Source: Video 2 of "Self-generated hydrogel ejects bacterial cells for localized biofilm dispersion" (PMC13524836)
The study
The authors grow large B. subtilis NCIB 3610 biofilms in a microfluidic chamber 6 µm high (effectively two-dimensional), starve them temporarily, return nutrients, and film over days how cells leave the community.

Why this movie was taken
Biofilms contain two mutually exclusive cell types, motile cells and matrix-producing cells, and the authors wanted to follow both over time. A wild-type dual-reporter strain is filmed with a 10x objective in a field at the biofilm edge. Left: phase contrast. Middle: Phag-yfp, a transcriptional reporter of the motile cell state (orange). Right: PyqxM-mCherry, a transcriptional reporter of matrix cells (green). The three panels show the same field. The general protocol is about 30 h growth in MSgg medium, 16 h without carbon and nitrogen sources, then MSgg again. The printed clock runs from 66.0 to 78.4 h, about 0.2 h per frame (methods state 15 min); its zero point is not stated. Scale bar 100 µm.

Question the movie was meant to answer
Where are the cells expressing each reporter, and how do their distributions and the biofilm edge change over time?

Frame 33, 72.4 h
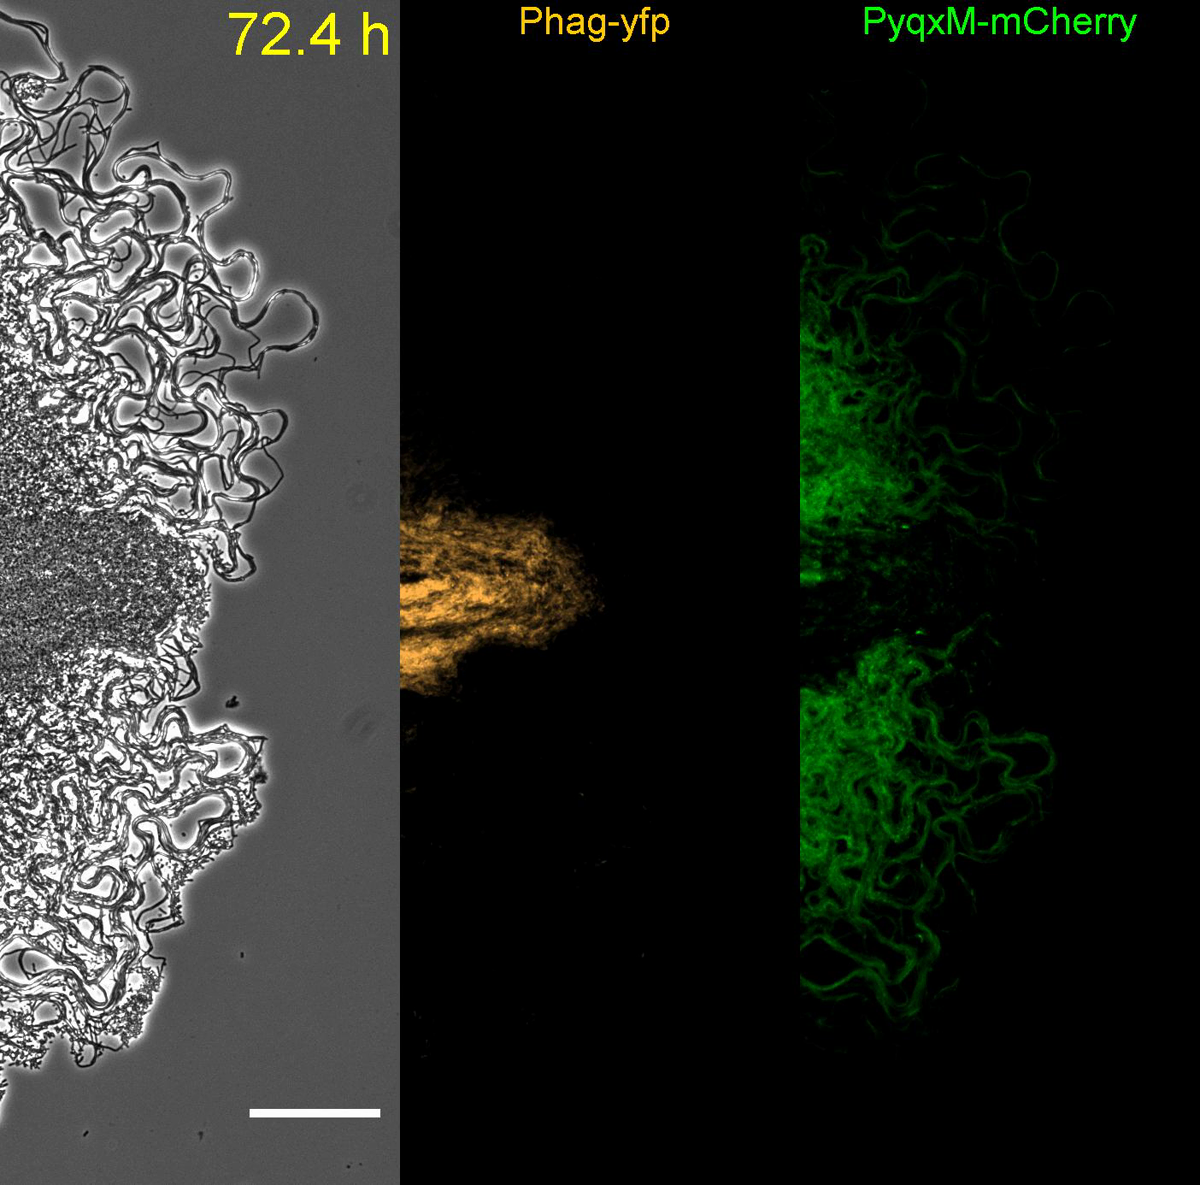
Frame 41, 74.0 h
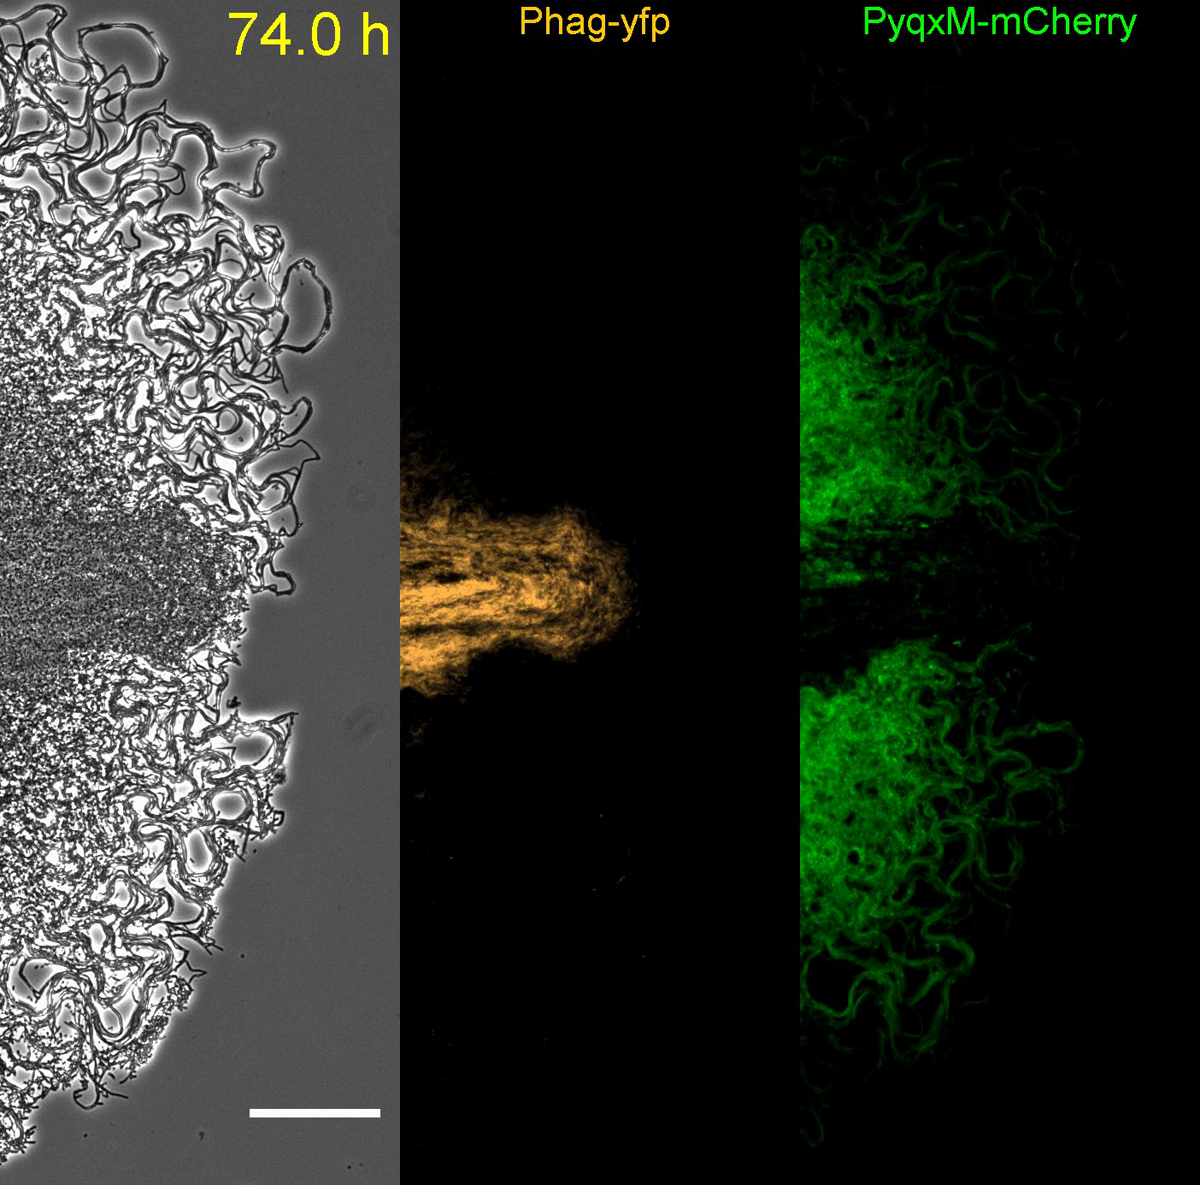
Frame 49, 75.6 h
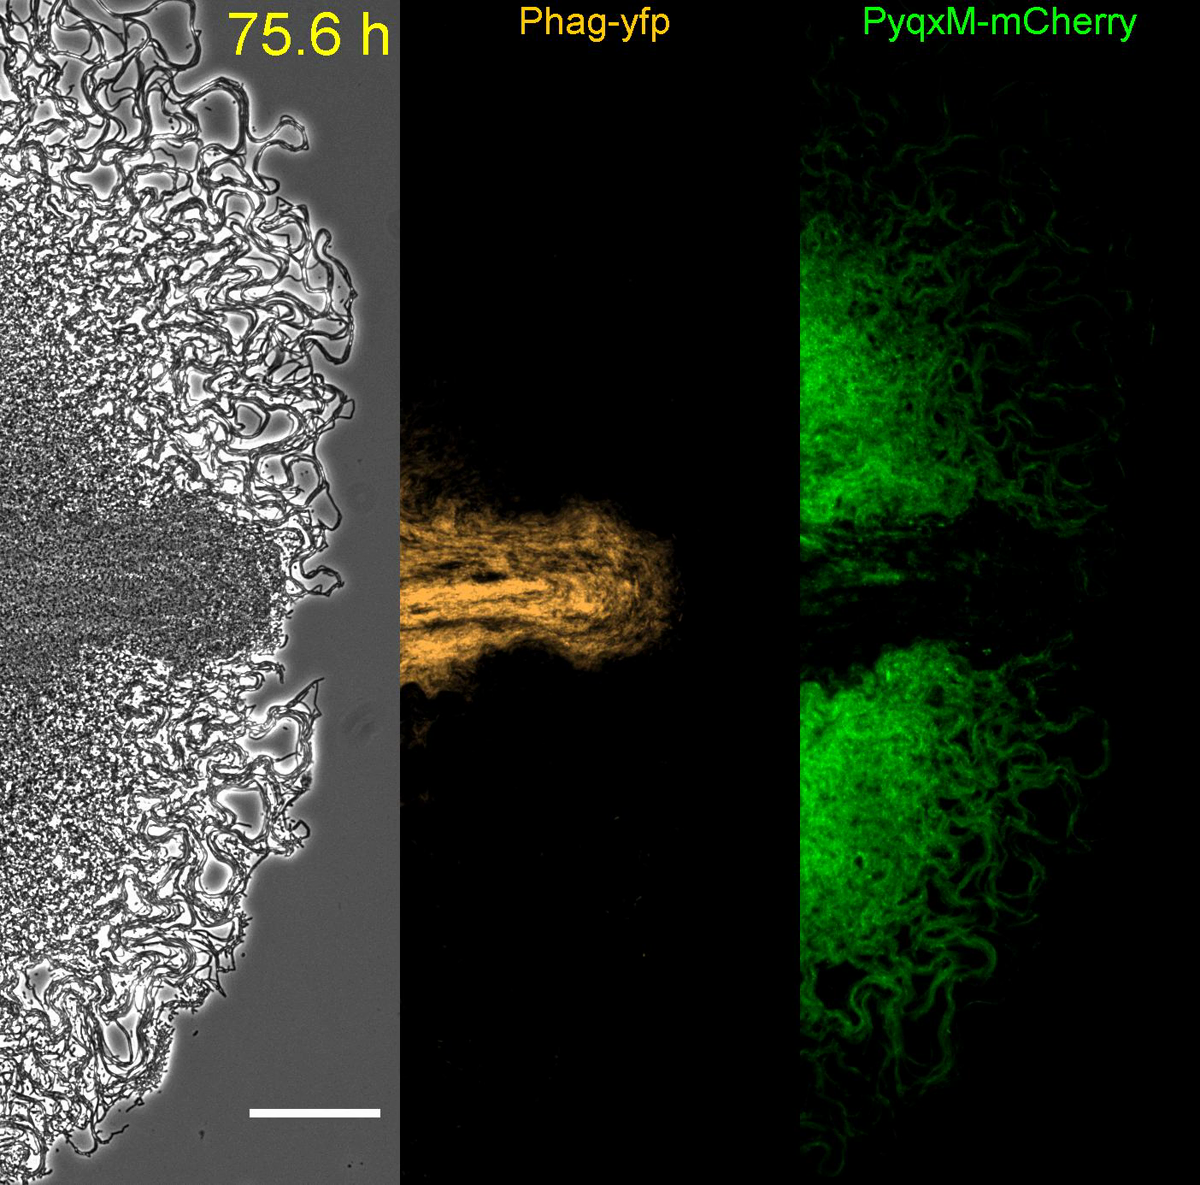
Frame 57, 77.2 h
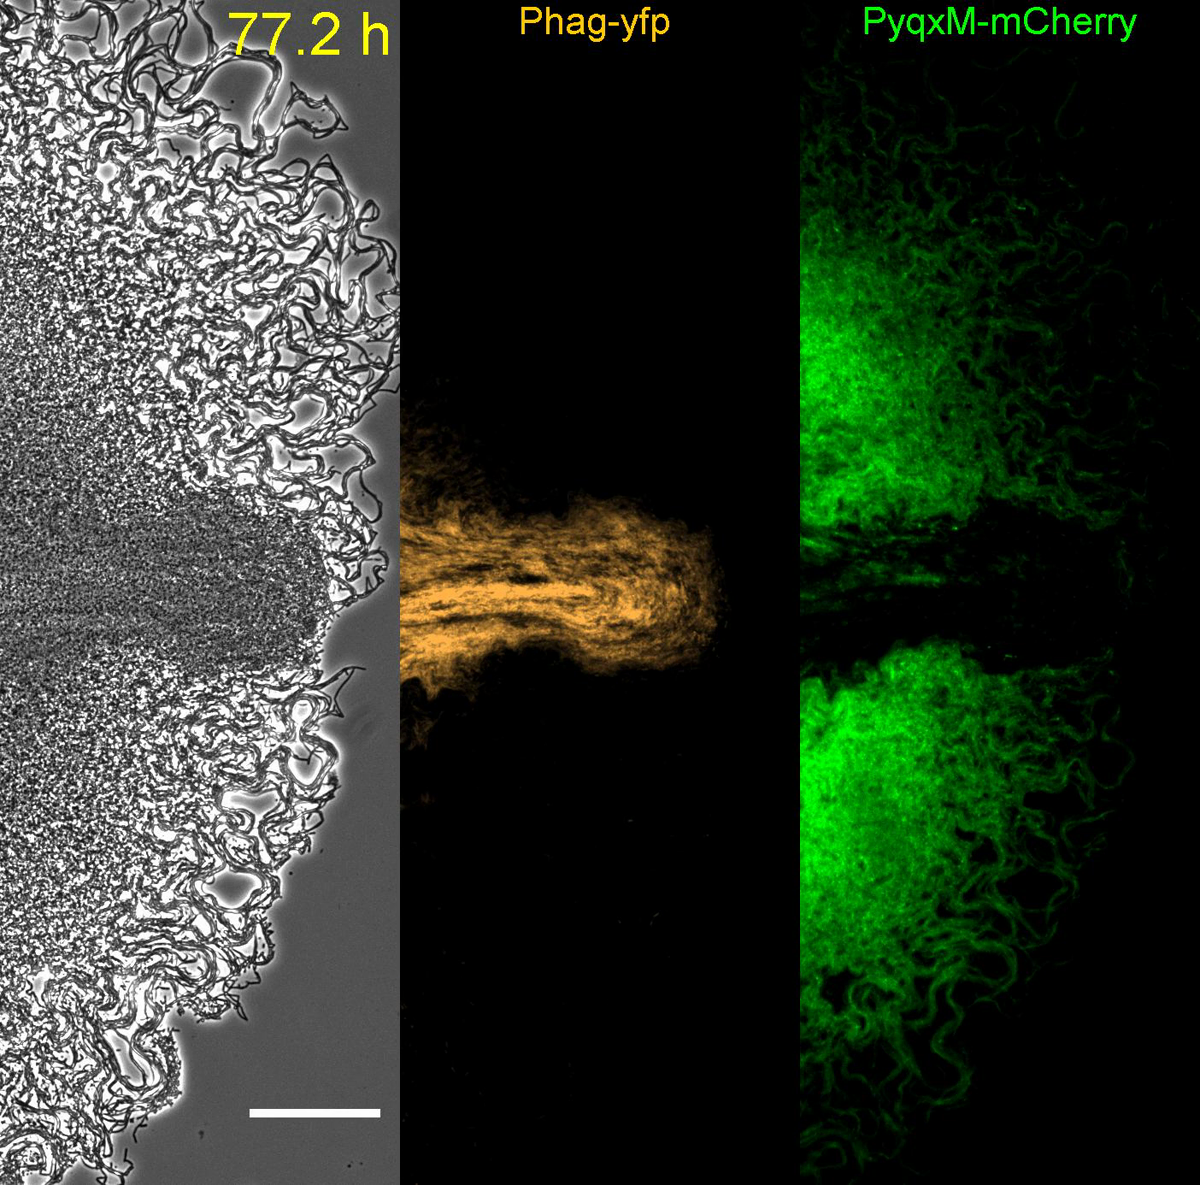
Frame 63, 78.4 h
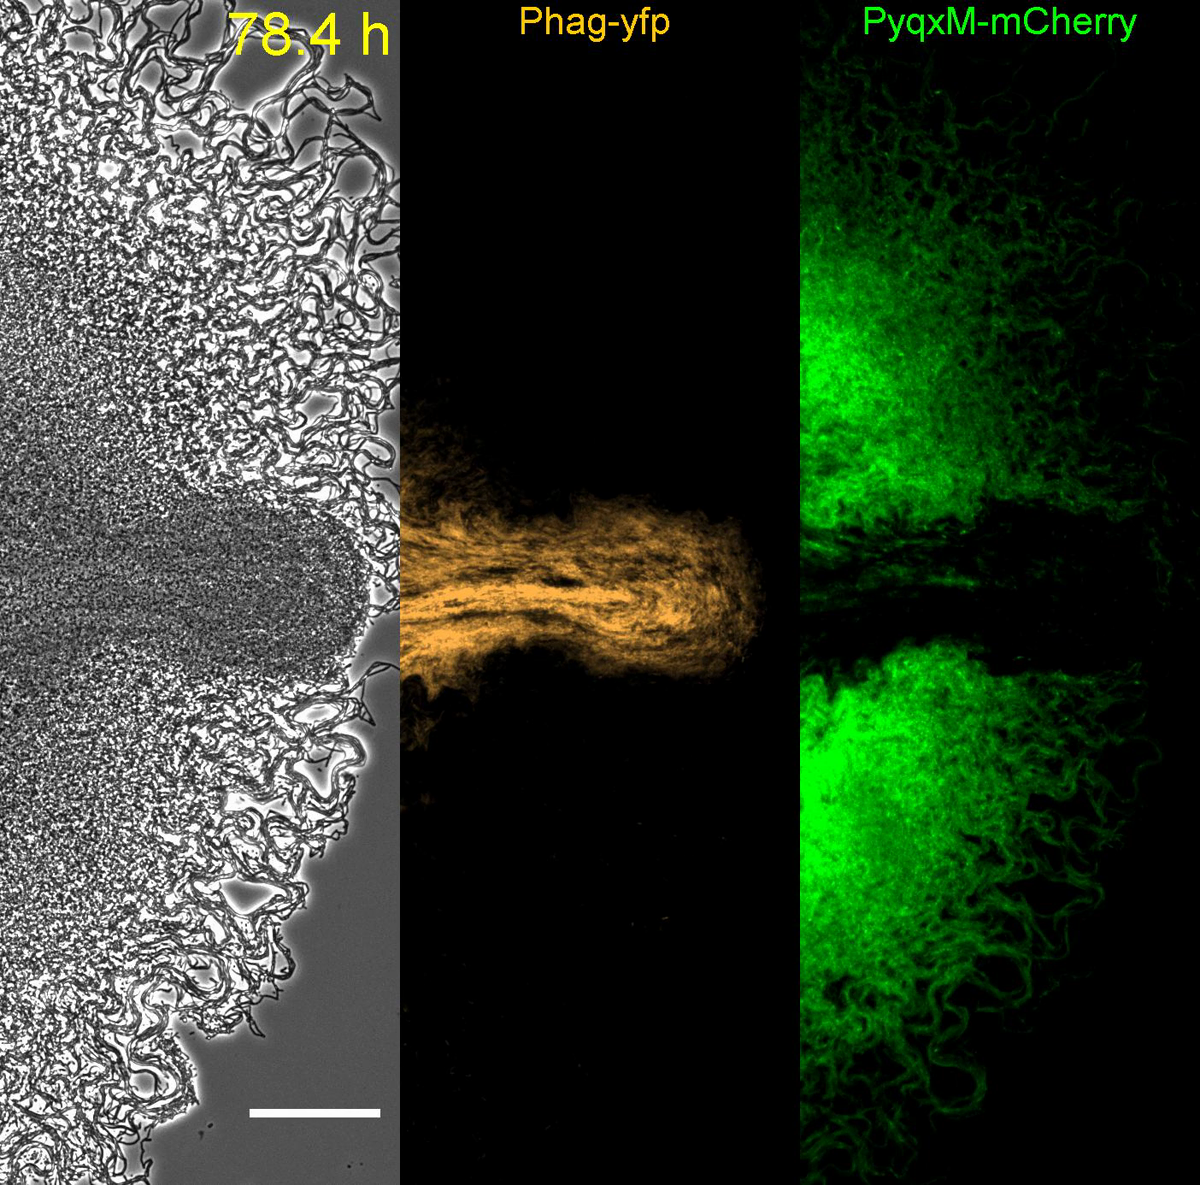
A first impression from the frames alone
Phag-yfp appears within nearly stationary, PyqxM-rich matrix. A faint Phag-yfp zone grows beyond the sharp motile lobe, mainly in the inner upper flank, where PyqxM-mCherry is strong and also rising. It does not travel outward with the lobe. Possible causes are matrix cells switching to the motile state while keeping stable mCherry, small embedded motile lineages, or motile cells wedging into the wall. The first would mean a new motile reservoir opening inside matrix territory. Overlap at 10x, or light spread from the bright lobe, does not prove co-expression; the texture and one-sided shape argue only weakly against light spread.

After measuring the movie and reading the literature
Motile-gene signal brightens inside nearly still matrix flank
Beside a tongue of motile bacteria pushing out of one biofilm, ten patches in the slow-moving matrix wall gradually lit up with the motile-cell reporter, and all ten ended slightly poorer in matrix reporter than their surroundings, which fits separate embedded motile cells but does not prove it.

The test that would settle the origin of this signal, following single cells with both reporters, cannot be run on this low-magnification, multilayer movie. What can be shown is narrower, and comes from one dispersal event.

As the motile tongue pushes outward, its inner upper flank is not a clean border. A faint Phag-YFP zone builds up within PyqxM-mCherry-rich matrix, from mean 1.5 at frame 17 to 8.9 at frame 33 and 30.4 at frame 63, while matrix further away stays below 0.3. It is detectable by frames 17-25, before the reported start. It is too broad for glare: YFP dies within 5-34 µm along the outer tongue but takes 45-98 µm here.

The flank is nearly still. Five of five tracked points moved 8-21 µm over frames 37-63, against about 77-80 µm or more for three tongue points. Nine of nine points followed with the material gained YFP. From frame 33, YFP per area rose 4.3-fold while tissue area grew 1.47-fold, so planar growth alone does not explain it.

Overlap with matrix is partly interleaving. Ten of ten flank patches end lower in mCherry than their surroundings, against 3-6 of ten by chance; nine of ten already were at frame 33. Pixel correlation is -0.63, strongest at zero shift. All ten patches already carried YFP at frame 33, and nothing substantial appeared later more than 5 µm from existing YFP.

Several results cut the other way. The depletion is slight, 1-24%, and mCherry keeps rising inside every patch about as fast as outside. Matrix cells stacked above and below would do this, but so would co-expression. Two of seven traceable patches were YFP-dark at frame 25, one with almost matrix-level mCherry. Some early YFP arose away from visible YFP, when tracking is poor.

I favour embedded motile-state cells brightening in place (about 60%, inferred), with silent cells switching on hag or matrix cells switching at about 15% each. The zone meets the frame edge and could fringe an unseen motile domain.

The paper describes interior motile cells pushed outward and uses a model without cell-type conversion; I found no flank zone in the text read, and its figures were unavailable. No other movie carries reporters. Kampf 2018 already shows exclusive states and silent-to-hag switching in single cells. What remains new is the setting, in one event.

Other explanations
1. Matrix cells turn motile and keep stable mCherry: about 15%. For: mCherry persists and rises in 10 of 10 patches; patch 2 had near-matrix mCherry before YFP; some YFP arose away from visible YFP at f21-25; at coarse scale pixels gaining YFP began with more mCherry and gained less (60 to 149 v 43 to 151, f25-63), though this is confounded by the interior-edge gradient. Against: r is negative before and after; mCherry gain does not clearly slow where YFP appears (6 of 10 slower, 4 faster; r +0.15 to -0.18).

2. Reporter-silent or matrix-weak cells turn on hag: about 15%. Fits the 2 of 7 patches dark at f25, both already lower in mCherry. Not separable from weak lineages below the clipped black level.

3. Motile cells wedging in from the lobe or from off-frame: about 8%. Against, after f33: 5 of 5 halo points show matching YFP and mCherry motion, and all patches pre-existed. Before f25 untested; fast swimmers would be missed between frames.

4. Glare, bleed-through or display gain: about 2%. Bleed-through predicts positive correlation; gain would raise far controls; glare would appear along the whole lobe. For the small lower zone the blur test is less clean (fall-off 9-59 µm).

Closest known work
Nearest: PMC6123443 (opened by keyword), Kampf 2018, single-cell microfluidics with Phag-cfp and PtapA-yfp. Same: largely exclusive states, both together in 0.3%, and cells expressing neither can later turn on either. Differs: LB, hag-deleted cells, no mature biofilm or dispersal. Left as new: patches gaining motile reporter within a slow flank beside an ejecting lobe, in one event.

PMC10661151 (opened by keyword), Dergham 2023: time-lapse confocal mosaics in submerged biofilms, including a PtapA-mCherry/Phag-gfp strain; not read closely enough to know whether it shows similar in-place pockets.

PMC10469600 (opened by keyword): paired reporters in colonies, mixed and exclusive pairs; thin sections and flow cytometry rather than tracking.

PMC6282208 (opened): commentary on the bistable switch.

PMC13524836: source, opened.

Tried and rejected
Blur: rejected for the upper zone by fall-off width. Registration offset: ±5 px scan, minimum at zero. Advection through a fixed window: contributes near the left edge, but the rise persists in material coordinates. Repeated frames: none, all consecutive pairs differ. Coarse quartile test pointed toward switching but is gradient-confounded. Earlier estimate of 1.2-1.3-fold area growth from track spacing was replaced by the flow measurement: 1.47-fold from f33, 1.26-fold from f41. Lower-zone history before f41 is unusable. Searches 22-24, 28, 29, 39 found no description of this flank zone in titles or abstracts.

